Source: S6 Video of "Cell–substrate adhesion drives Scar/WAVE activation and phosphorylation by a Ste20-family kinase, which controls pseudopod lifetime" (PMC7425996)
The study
The authors examine phosphorylation of Scar/WAVE, part of a five-protein complex that promotes actin-based protrusions through Arp2/3, in Dictyostelium and mammalian cells. They replace phosphorylated serines in Scar and compare the behaviour of the cells.

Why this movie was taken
It compares Dictyostelium cells lacking their own Scar and expressing, left to right, normal Scar (WT), Scar with 13 serines changed to alanine (S13A, cannot be phosphorylated there) or the same serines changed to aspartate (S13D, meant to mimic phosphorylation). Cells migrate under agarose up a folate gradient; the gradient's direction in the frames is not stated. Green is EGFP-Nap1, a Scar complex member. Red is not defined in the caption; it is probably LifeAct-mRFPmars2, marking F-actin. AiryScan confocal, 1 frame every 3 s, 90 frames, clock 00:00 to 04:27 (min:s). Scale bar 10 µm.

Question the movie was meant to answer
Where and when do the Scar complex and F-actin appear in migrating cells with each form of Scar, and do the three cells differ?

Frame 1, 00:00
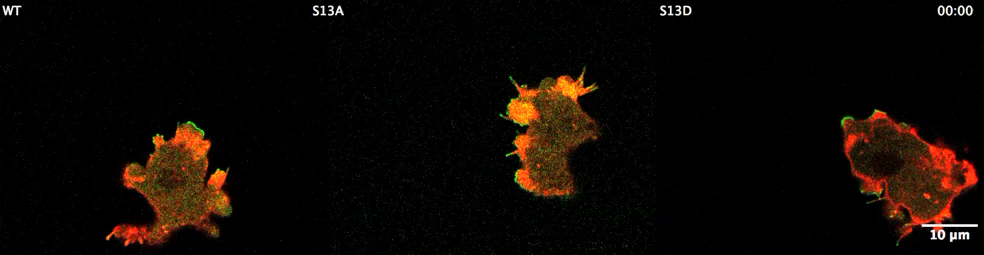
These Dictyostelium cells crawl by building actin at their front. The Scar complex (Scar, Nap1, PIR121, Abi and HSPC300), once activated by Rac at the membrane, turns on Arp2/3, which nucleates branched filaments that push the membrane out. EGFP-Nap1 reports where the complex is recruited; the second marker, probably LifeAct, reports F-actin. Because the cells lack their own Scar, any consistent difference should reflect whether those 13 serines can be phosphorylated (WT), cannot be (S13A) or are permanently charged (S13D). The test is how often, how broadly and how long the complex stays at the edge.

The WT cell is already protruding: Nap1 forms a thin, continuous line along the tip of its largest pseudopod, and F-actin fills the lobe just behind, as expected if the complex drives assembly at the membrane. Smaller side projections carry Nap1 only at their tips. The S13A cell has several F-actin-rich lobes along one side, edged with Nap1 and bearing spikes. The S13D cell shows shorter Nap1 patches, with F-actin mostly in a cortical rim and a dense region at the opposite end, possibly its rear. One frame from one cell each cannot show whether these differences persist, or which way each cell is moving.

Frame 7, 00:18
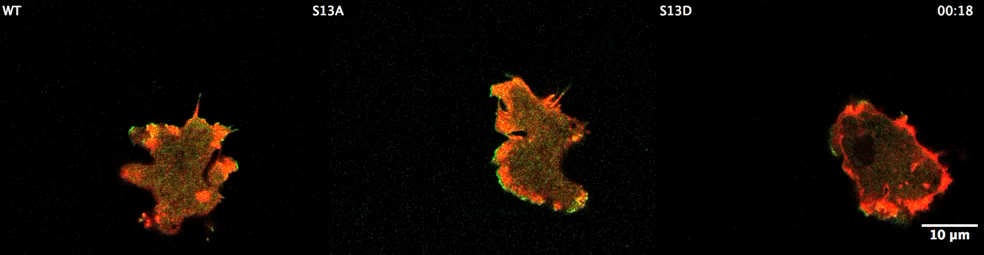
The S13A cell turns separate protrusions into one broad front, suggesting that a Scar complex without these phosphates can still be recruited and drive Arp2/3. Nap1 fills in between its lower lobes, and F-actin builds just behind as the membrane advances past the spike bases. Nap1 also marks a new extension at the lower end, while the rounded upper lobe loses much of its F-actin and a cleft separates it from the broad front.

The WT cell redistributes its protrusion instead: the Nap1 line on its main pseudopod breaks up after about 6 s, a thin spike remains there, and Nap1 edges the flanking lobes. Its F-actin-rich trailing projection shrinks.

In S13D, Nap1 stays patchy, fading at one corner before a short arc returns along the adjacent edge, which bulges slightly. The opposite, actin-dense end draws in, supporting its reading as the rear, probably through myosin II contraction. Eighteen seconds cannot separate a mutant effect from ordinary pseudopod cycling.

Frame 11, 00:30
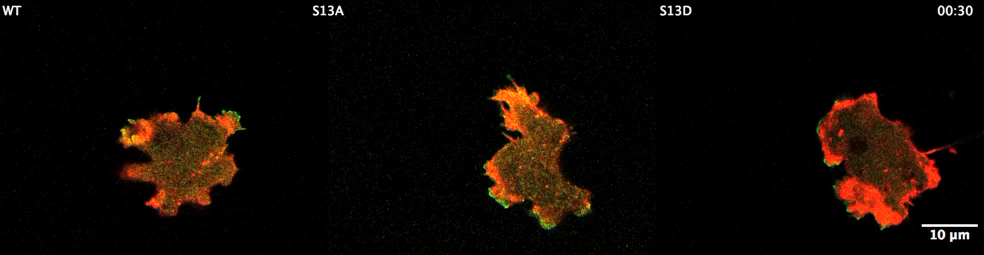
The S13D cell runs through one protrusion cycle, showing that Scar with these charges can still act in a growing protrusion. At 00:18 its side bulge carries Nap1 outside an F-actin line, probably the old cortex. Within 3-6 s Nap1 becomes a continuous arc roughly 10 µm long, F-actin fills in behind it and the old line fades. The order fits Scar-driven Arp2/3 activity at new membrane, but in other Dictyostelium work an F-actin-poor bulge that leaves a cortical line behind marks a bleb (PMC7007555), so pressure may have started this one. By 00:30 the arc is breaking into patches, so S13D's earlier patchiness may have been just a phase. A second F-actin-dense lobe spreads with only short Nap1 patches at its tips. A thin F-actin strand trails from the withdrawing end, probably a retraction fibre.

In S13A, the broad Nap1 front splits into patches as a new Nap1-edged bulge emerges beside it. Its upper lobe is F-actin-rich again, so the earlier loss was temporary.

The WT cell rebuilds two small Nap1-tipped lobes at separate corners, while a side lobe merges with the body, closing its cleft. All three cells recruit and lose the complex, so differences in duration remain untested.

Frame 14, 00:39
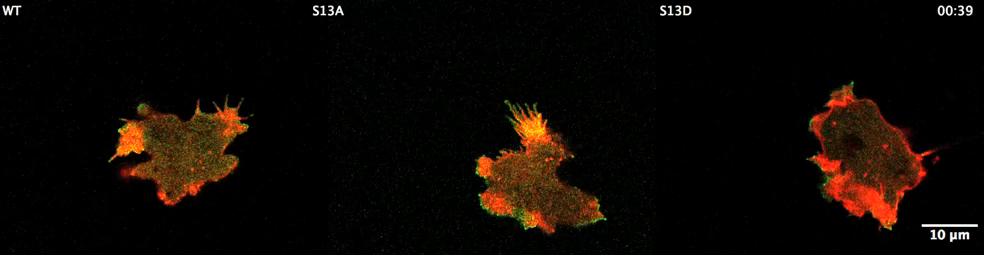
The S13A cell now pulls back one lobe while pushing out others, so a Scar complex lacking these phosphates can be withdrawn from one place as it works elsewhere. The upper lobe retreats by several micrometres and condenses into an F-actin-dense mass with a fan of spikes. The spikes occupy space the lobe covered earlier, so they are probably left standing as the membrane between them withdraws, although new filopodia could contribute. Several keep Nap1 at their tips. At the opposite end, Nap1 edges the advancing lower lobes, appears in the cleft between two of them as it fills, and marks a corner that lengthens outward.

The WT cell does something similar on a smaller scale: two lobes lose most of their Nap1 edge and become spiky while still rich in F-actin, and a small Nap1-edged bulge starts beside one of them.

In S13D, a new Nap1-tipped projection grows beyond the F-actin rim within 6-9 s, and Nap1 also edges new growth beside the dense lobe. The end with the trailing fibre draws in further, again suggesting a rear.

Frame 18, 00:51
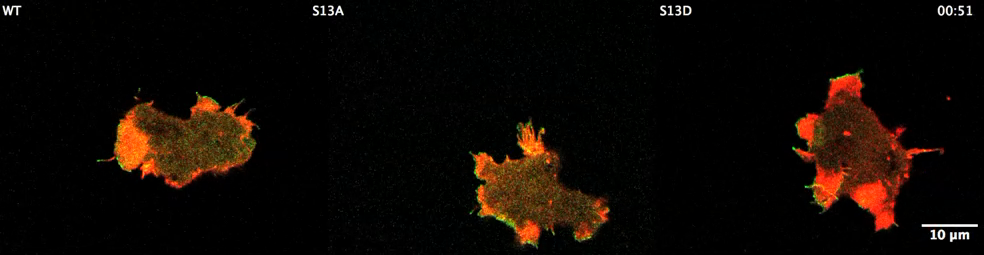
The S13D cell now drives three protrusions at once, further evidence that Scar with these charges can support sustained growth. Its newest projection widens into a blunt lobe: Nap1 spreads from the tips into a nearly continuous edge and persists for about 9 s, while F-actin fills in behind and the old cortical line at the base dissolves. A neighbouring bud does the same, and a comb-edged lobe beside the large dense one becomes strongly marked by Nap1. The dense lobe keeps its F-actin with little edge Nap1 and barely advances, as expected if filaments outlast the complex that started them. At the opposite end, the smooth F-actin rim breaks into spots and the trailing fibre shortens; the cell has crawled about 9 µm away from that end since the start, so it is the rear.

In WT, flanking projections merge with the main lobe into one broad F-actin-rich front, and a separate Nap1-capped bulge grows. A smooth, F-actin-poor bulge at the far end gains an actin rim within about 6 s, possibly a bleb.

The S13A cell's spiky lobe keeps shrinking as the body moves toward its Nap1-edged lobes. Nap1 seems to leave the tip of a lower lobe before lining the adjacent edge, but the whole cell dims at 00:45-00:48, so only the later gain is secure.

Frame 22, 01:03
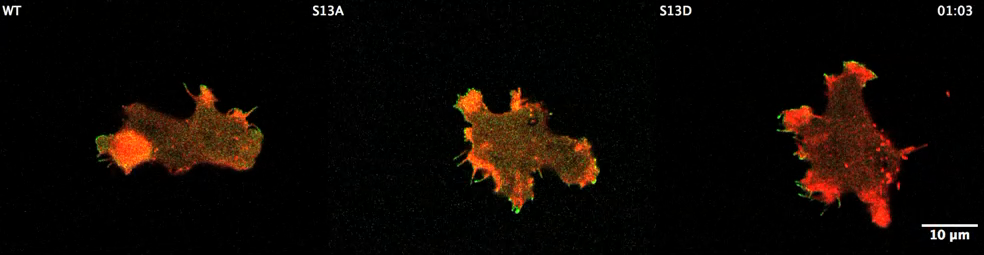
The S13A cell takes one stretch of edge through a full cycle, so Scar without these phosphates can still be both recruited and removed. Nap1 forms a continuous line there, F-actin fills in behind within about 3 s, then by 01:00 the line breaks up and the edge becomes spiky, with Nap1 at several tips. The adjacent lower lobe lengthens with a Nap1 focus at its tip, while the retreating fan collapses into a shorter bundle. The cell's abrupt displacement after 00:57 carries every feature together, so it is probably re-centring, not crawling.

In WT, the broad front does not last: its F-actin condenses into a rounded mass, while an F-actin-poor bulge with Nap1 signal grows beyond it. A similar bulge swells at the opposite end; these may be new pseudopods or blebs.

The S13D cell keeps Nap1 on its blunt lobe, though increasingly patchy, as the tip advances about 2 µm. The large dense lobe loses F-actin, consistent with disassembly without new nucleation.

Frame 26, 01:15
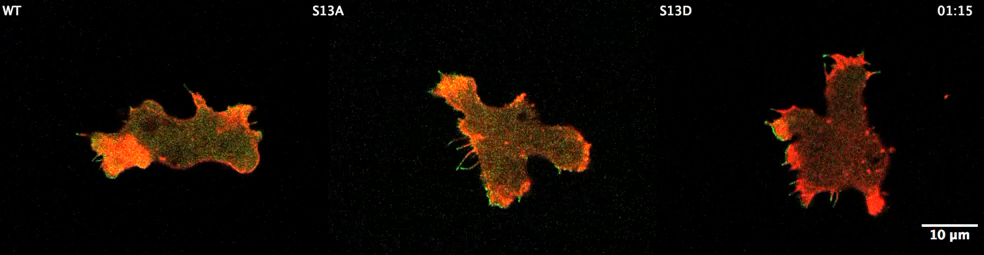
The S13A cell now sustains several pseudopods at once, again showing that Scar without these phosphates supports Arp2/3-driven growth. Its upper lateral lobe advances roughly 3 µm with Nap1 along much of the outer edge throughout and F-actin filling the space behind. The pointed lower lobe broadens into a blunt, Nap1-edged front. Between them, cortical F-actin thins, while spikes persist with Nap1 at their tips without starting a lobe there. The old fan is largely absorbed.

In WT, F-actin spreads from the rounded mass into the Nap1-marked bulge beyond it until the boundary disappears, favouring a pseudopod over a persistent bleb. A smooth, F-actin-poor bulge that appears on its upper side by 01:15 could be a bleb.

In S13D, the blunt lobe stalls as its Nap1 edge breaks up and its tip becomes spiky. A side lobe's Nap1 thins to patches at 01:06, then gathers strongly at its tip by 01:12-01:15, while a small bud beside it lights up with Nap1 at 01:06, so recruitment shifts and strengthens locally. The trailing fibre disappears as the rear tidies up, probably by retraction.

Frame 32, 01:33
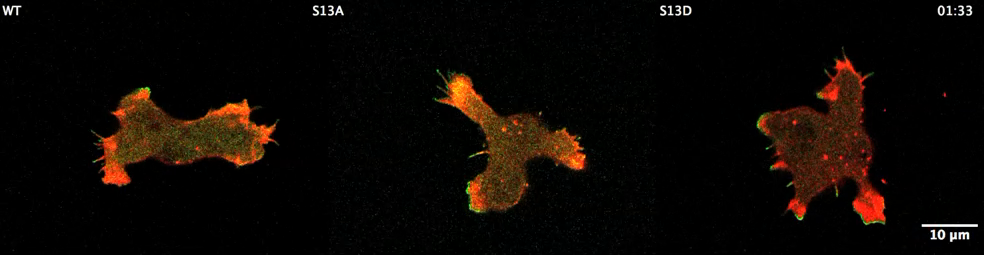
The WT cell swaps one pseudopod for another. Its rounded F-actin mass disappears from the inner side outward within about 12 s, leaving a dense band at the edge, as expected if old filaments disassemble while nucleation is confined to the membrane. One end of that band keeps a Nap1 cap while it advances, then stalls as the cap disappears at about 01:30. Meanwhile Nap1 appears beside the smooth upper bulge, spreads over its edge and ends as a cap on a small F-actin-rich lobe. Even if this bulge began as a bleb, it became a site of Scar-linked protrusion. The nearby spiked projection is absorbed.

The S13A cell lets its lateral lobe become narrow and spiky with little Nap1 along its edge, and the lobe on its other side also turns spiky. Its lower lobe's F-actin rim fades at 01:27-01:30, but the whole cell dims then, probably as focus shifts; afterwards F-actin is rich beside a Nap1-edged corner.

In S13D, the lower F-actin-dense projection lengthens and broadens with Nap1 along its tip, so dense F-actin alone does not identify a rear. The former blunt lobe tapers, but buds a Nap1-tipped side lobe.

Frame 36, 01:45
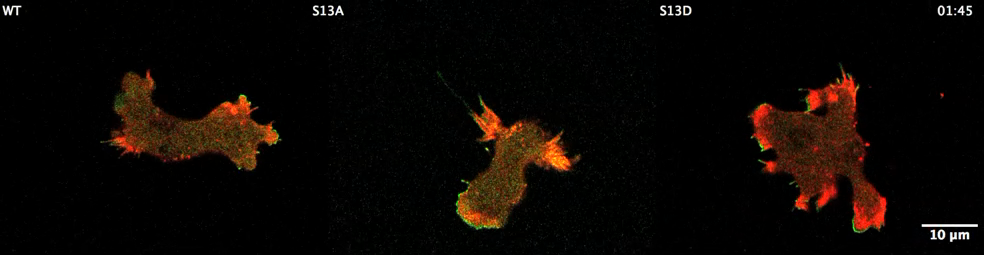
The S13A cell concentrates its protrusion in one place. Nap1 spreads from the lower lobe's corner into a broad, nearly continuous crescent over about 12 s, and F-actin builds behind it as the edge advances. Meanwhile the narrow upper lobe withdraws by several micrometres, leaving spikes and one long, thin thread, probably a retraction fibre, and the other side lobe condenses into spiky F-actin. Scar without these phosphates can therefore support a dominant front while other protrusions collapse; competition for Scar complex or actin, or contraction by myosin II, could contribute.

The WT cell withdraws its old F-actin-dense corner, leaving spikes. Its nearby Nap1 cap gives way to a smooth, F-actin-poor bulge with diffuse Nap1, possibly a bleb or membrane seen face-on. At the opposite end, Nap1 returns to several tips.

S13D keeps several sites active: one rounded lobe holds a Nap1 edge as F-actin fills in, new F-actin-rich projections grow below, and the stalked lobe loses F-actin inside but keeps it near its Nap1-marked edge.

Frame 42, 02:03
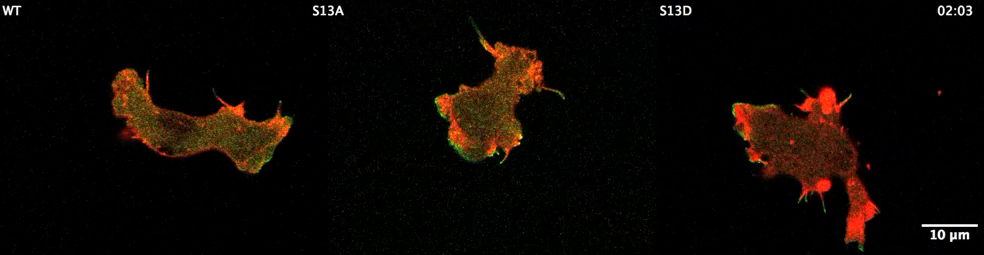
The S13A cell becomes clearly polarised, showing that Scar without these phosphates can sustain a front for many seconds. Nap1 lines much of the lower lobe for about 15 s while F-actin thickens behind it; the line then fragments as a corner lobe grows and spikes form opposite. By 02:03 a Nap1-edged, F-actin-poor bulge extends past the F-actin band, probably new membrane not yet filled. At the other end, the spiky mass breaks up into small round swellings with F-actin rims, probably blebs driven by myosin II contraction, and leaves a long fibre as it draws in. The final abrupt displacement is again probably re-centring.

In WT, one end throws out rounded, F-actin-poor bulges that gain actin rims within 3-6 s while F-actin lines persist inside, fitting blebs that leave old cortex behind (PMC7007555). The far end extends with Nap1 moving between its tip and lower corner, and the upper side lobe shrinks to a spiked stub.

In S13D, the left lobe nearly loses Nap1, then regains it within about 9 s along two sides of that corner. Two other projections collapse into compact, spiky F-actin knobs with little Nap1, while the lower projection lengthens and narrows, keeping Nap1 at its tip.

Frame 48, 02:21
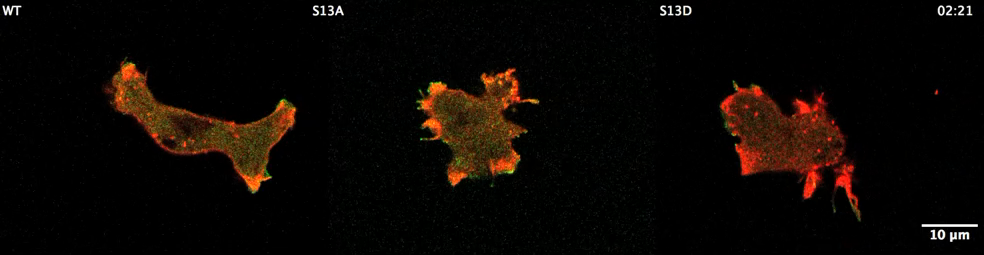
The S13D cell shows how briefly the Scar complex can act. At its lower front corner, Nap1 grows from a small patch at 02:09 into a continuous edge by 02:12-02:15, and F-actin fills in behind it. Nap1 is almost gone by 02:18, yet F-actin stays dense, as expected if filaments outlast their nucleator. The upper lobe also loses much of its Nap1 edge at about that time, so a shared signal or a focus change is possible. The long lower projection collapses into a fork whose thin, Nap1-bearing prongs are probably left by retreating membrane. Its spiky neighbour briefly grows a Nap1-tipped extension.

The S13A cell's continuous front breaks into several short, spiky lobes with Nap1 at their tips, while the opposite end draws in and one of its two long fibres shortens and vanishes. The cell still moves about 5 µm in the direction of that front in 18 s, so its polarity outlasts the unbroken Nap1 line.

The WT cell's far end forks: its lower lobe lengthens, gains a Nap1 cap by 02:18 and becomes a pointed, F-actin-dense tip. The upper corner keeps Nap1, and the spiked stub between the two ends is absorbed.

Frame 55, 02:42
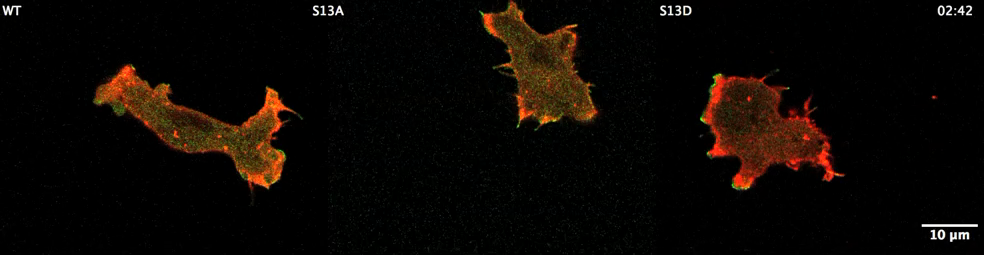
The S13D cell now builds a broad front, so Scar with these charges can also act along one long edge. Separate Nap1 patches at 02:27-02:30 join by 02:33 into a nearly continuous line of about 10 µm along the leading side; F-actin thickens behind it as the line breaks toward the corners by 02:42. The cell advances about 5 µm in that direction in 21 s. The corner that kept dense F-actin after losing Nap1 has lost most of it by 02:27, so those filaments outlasted the complex only briefly; a small Nap1-marked bump there grows into an F-actin-rich lobe. At the rear, the forked prongs shorten into spiky stubs.

In S13A, Nap1 fills the edge between the side spikes and marks patches of the lower margin around 02:27, and F-actin condenses behind the side patch by 02:30. The lower margin then turns spiky, with Nap1 mostly at spike tips, while the upper corner extends into a lobe. The opposite upper lobe's F-actin spots give way to a thin rim. The late large shifts move the whole outline together, so they are probably re-centring.

The WT cell's upper corner loses its Nap1 and becomes spiky, while its neighbouring lower lobe rounds out behind a renewed Nap1 arc. Nap1-bearing bulges also appear at the far end.

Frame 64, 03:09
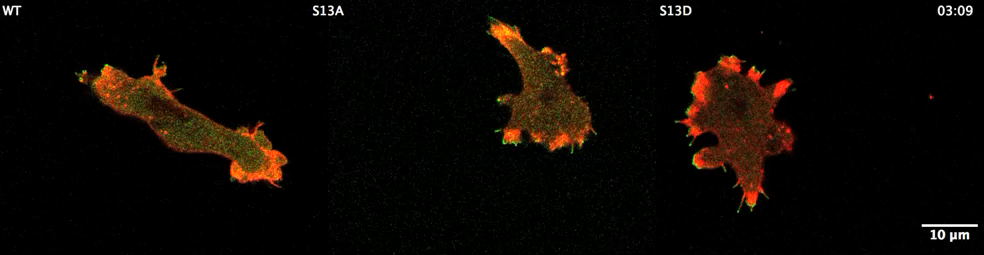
The S13D cell breaks up its front and builds many short protrusions around its edge, so Scar with these charges can work at several sites at once. Two Nap1-capped buds on its old front and a Nap1-tipped spike opposite become F-actin-dense lobes within about 6-12 s. The stretch beside the upper corner loses Nap1 and then F-actin by 02:54, but regains both by 03:06. The lower projection lengthens into a spiky point, while the forked stubs shrink into a rounded flank with cortical F-actin spots, probably the rear. One cell cannot show whether this multiplicity comes from the mutation.

In S13A, Nap1 and F-actin recur in patches along the broad lower margin as the cell body moves nearly 5 µm that way, so the narrowing opposite lobe, still F-actin-rich at its tip, is probably becoming a tail. A side corner condenses into small F-actin-rimmed swellings, possibly blebs.

The WT cell's upper corner collapses into a few spikes that are still visible, shortened, at 03:09. An F-actin-poor bulge beside it fills with F-actin within about 6 s, re-forming a broad end. The whole cell dims at 03:00-03:03 and recovers, so the dip in F-actin at the far end is probably a focus change.

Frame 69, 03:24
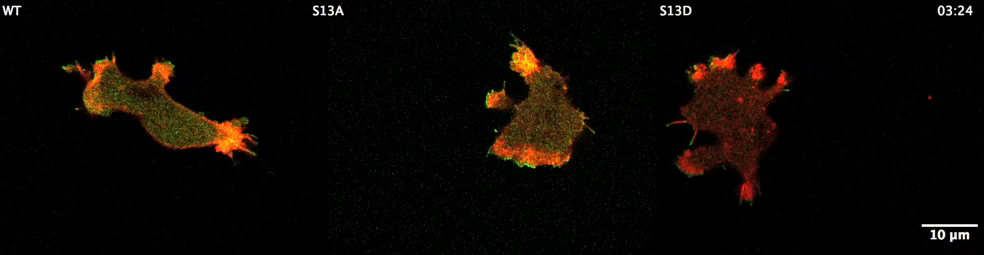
The S13A cell rebuilds a broad front, showing again that Scar without these phosphates can return to a margin it had left patchy. Nap1 spreads between the lower lobes into a nearly continuous line by 03:15-03:18, ahead of relatively F-actin-poor cytoplasm. F-actin then fills in as a thick band by 03:21-03:24, the order expected if the complex activates Arp2/3 at the membrane. Its opposite lobe shortens into a dense, spiky mass, while a side stub swells into a Nap1-tipped knob.

The WT cell ends a long stall: one of its two broad ends withdraws into a compact F-actin mass and the cell's centre shifts about 6 µm away from it in 15 s, so that end has become the rear. Small round, F-actin-poor swellings there are probably blebs from myosin II contraction, and the spikes left outside are probably retraction fibres. Its side stub instead thickens into a Nap1-edged lobe.

In S13D, the upper protrusions narrow to Nap1-tipped knobs. A flank lobe loses F-actin, leaving a thin fibre, and the lower projection shortens. The lower side lobe extends with Nap1 before its F-actin dims; the whole cell dims by 03:24, so focus may contribute.

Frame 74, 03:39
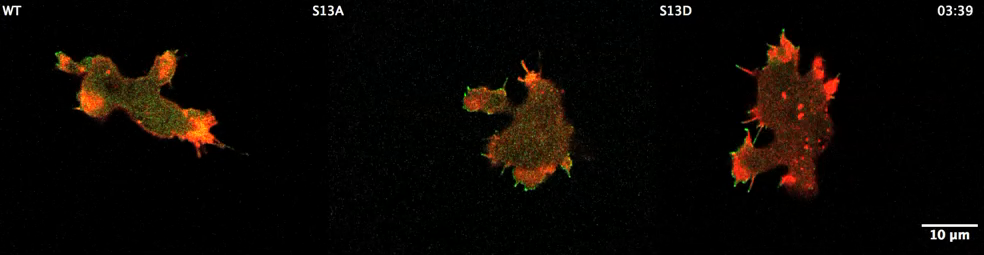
The S13A cell narrows its broad front within seconds, so Scar without these phosphates can still be removed quickly. By 03:27-03:30 the Nap1 line has broken into patches and the outer parts of the F-actin band are thinning. A central F-actin-rich lobe keeps patches of Nap1 at its edge, and the cell still moves about 3 µm that way in 15 s, so the front is focused, not abandoned. Its side knob lengthens by several micrometres behind a Nap1 edge, while the spiky upper mass dwindles to a few spikes.

In S13D, F-actin spots inside the outline become more conspicuous from 03:30, with little Nap1. Similar spots were visible earlier in all three cells, and the cell brightens overall, so a focus change may have revealed more of them. They are probably actin patches on the lower membrane, such as WASP-linked endocytic sites. Its upper knob opens into a Nap1-tipped, F-actin-rimmed cup whose hollow has largely filled by 03:39, and the lower side lobe regains Nap1 and dense F-actin. The final sideways jump is probably re-centring.

The WT cell's spiky rear draws in, trailing a long, thin retraction fibre, while F-actin condenses at its opposite end and its side stub lengthens.

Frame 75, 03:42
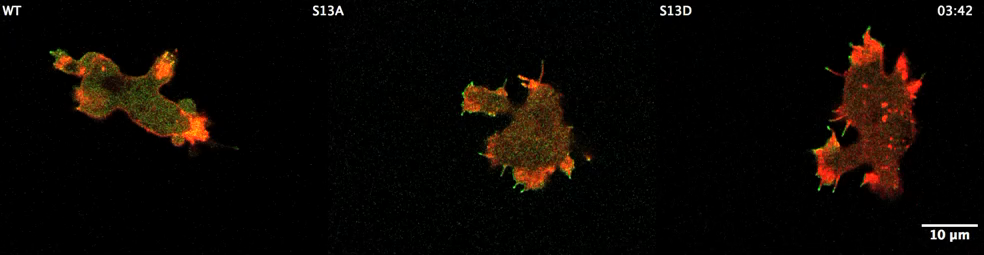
The WT cell's spiky end is blebbing again: two or three smooth, rounded swellings poor in F-actin appear or enlarge around its dense actin mass within 3 s. They lack a clear Nap1 edge, so pressure from myosin II contraction probably pushed membrane off the cortex there, rather than Scar-driven assembly. The end's long retraction fibre remains and the cell keeps moving away from it, supporting its reading as the rear. At the other end, the condensed F-actin mass thins sharply, probably by disassembly, while the nearby small projection keeps Nap1 at its tips.

The S13D cell's internal F-actin spots largely keep their arrangement and still carry little Nap1. Their survival across frames argues against noise and fits short-lived actin patches on the lower membrane. Its lobes and Nap1-tipped spikes otherwise change little; the roughly 15 µm jump of the whole cell is far too fast for crawling and must be re-centring.

The S13A cell holds its side lobe with Nap1 still at the outer edge, and its lower margin remains patchy.

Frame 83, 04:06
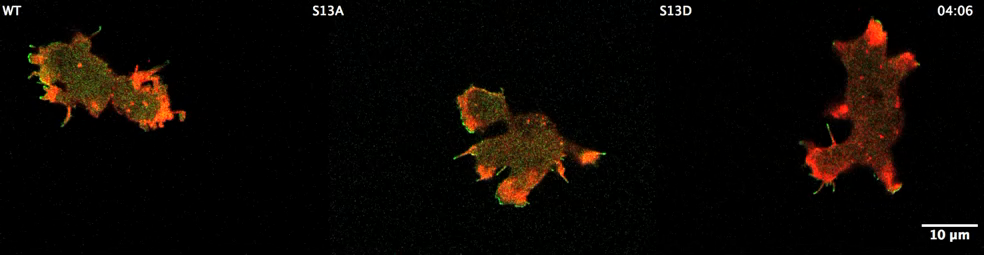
The WT cell is now crawling steadily, moving about 7 µm in 24 s away from its compact rear. The blebs beside its dense actin mass acquire F-actin rims and are mostly absorbed by 04:03, as expected when cortex re-forms under detached membrane. The neighbouring side projection loses its Nap1-marked tips, shortens and joins that mass as a spiky, F-actin-rich band around a small gap, probably pulled in by myosin II. Nap1 stays at tips of the leading end. A dark region that excludes both markers fades by about 04:03; it has been present through most of the movie, so it is probably the nucleus leaving focus, though a vacuole remains possible.

In S13A, the lower margin separates into distinct lobes, the largest keeping a Nap1 edge. The side lobe broadens and gains F-actin behind its Nap1 edge, and a thin Nap1-tipped extension opposite thickens into an F-actin-dense tip.

In S13D, Nap1 lines the lower side lobe at 03:48-03:57 and then largely leaves it as the edge turns spiky. The upper lobes narrow to F-actin knobs and several internal spots fade, fitting transient patches. The lower projection regains an F-actin-rich, Nap1-marked tip, while the spotted flank stays smooth with little Nap1.

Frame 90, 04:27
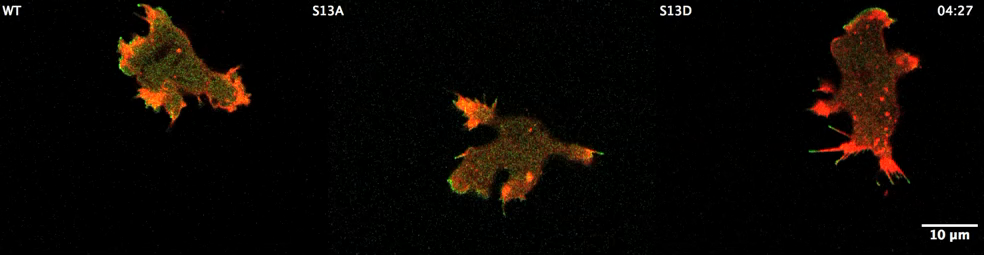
The S13D cell sets up a new leading end as the movie closes, again with a broad front. Nap1 first marks a neighbouring bud at 04:12-04:18, then from 04:21 spreads across the upper lobe into a nearly continuous cap with F-actin behind it, and the body moves nearly 4 µm that way. At the opposite end, the lower side lobe withdraws and leaves long, F-actin-rich spikes still tipped with Nap1, and the neighbouring projection also turns spiky.

The WT cell makes successive pseudopods at its leading end: a Nap1-marked, F-actin-poor bulge at 04:12 is F-actin-rich by 04:18, another beside it fills between 04:21 and 04:24, and a third follows. An actin-rich island, probably still attached out of focus, rejoins the cell through a Nap1-marked bulge. Its rear becomes more compact; the whole-cell shift toward that rear after 04:18 is too fast for crawling and is probably re-centring.

In S13A, the rounded side lobe collapses into a spiky F-actin mass, while Nap1 edges a lower lobe as its neighbour loses F-actin.

All three forms therefore recruit and lose the complex. Whether they differ in frequency, width or lifetime needs measurement across many cells.

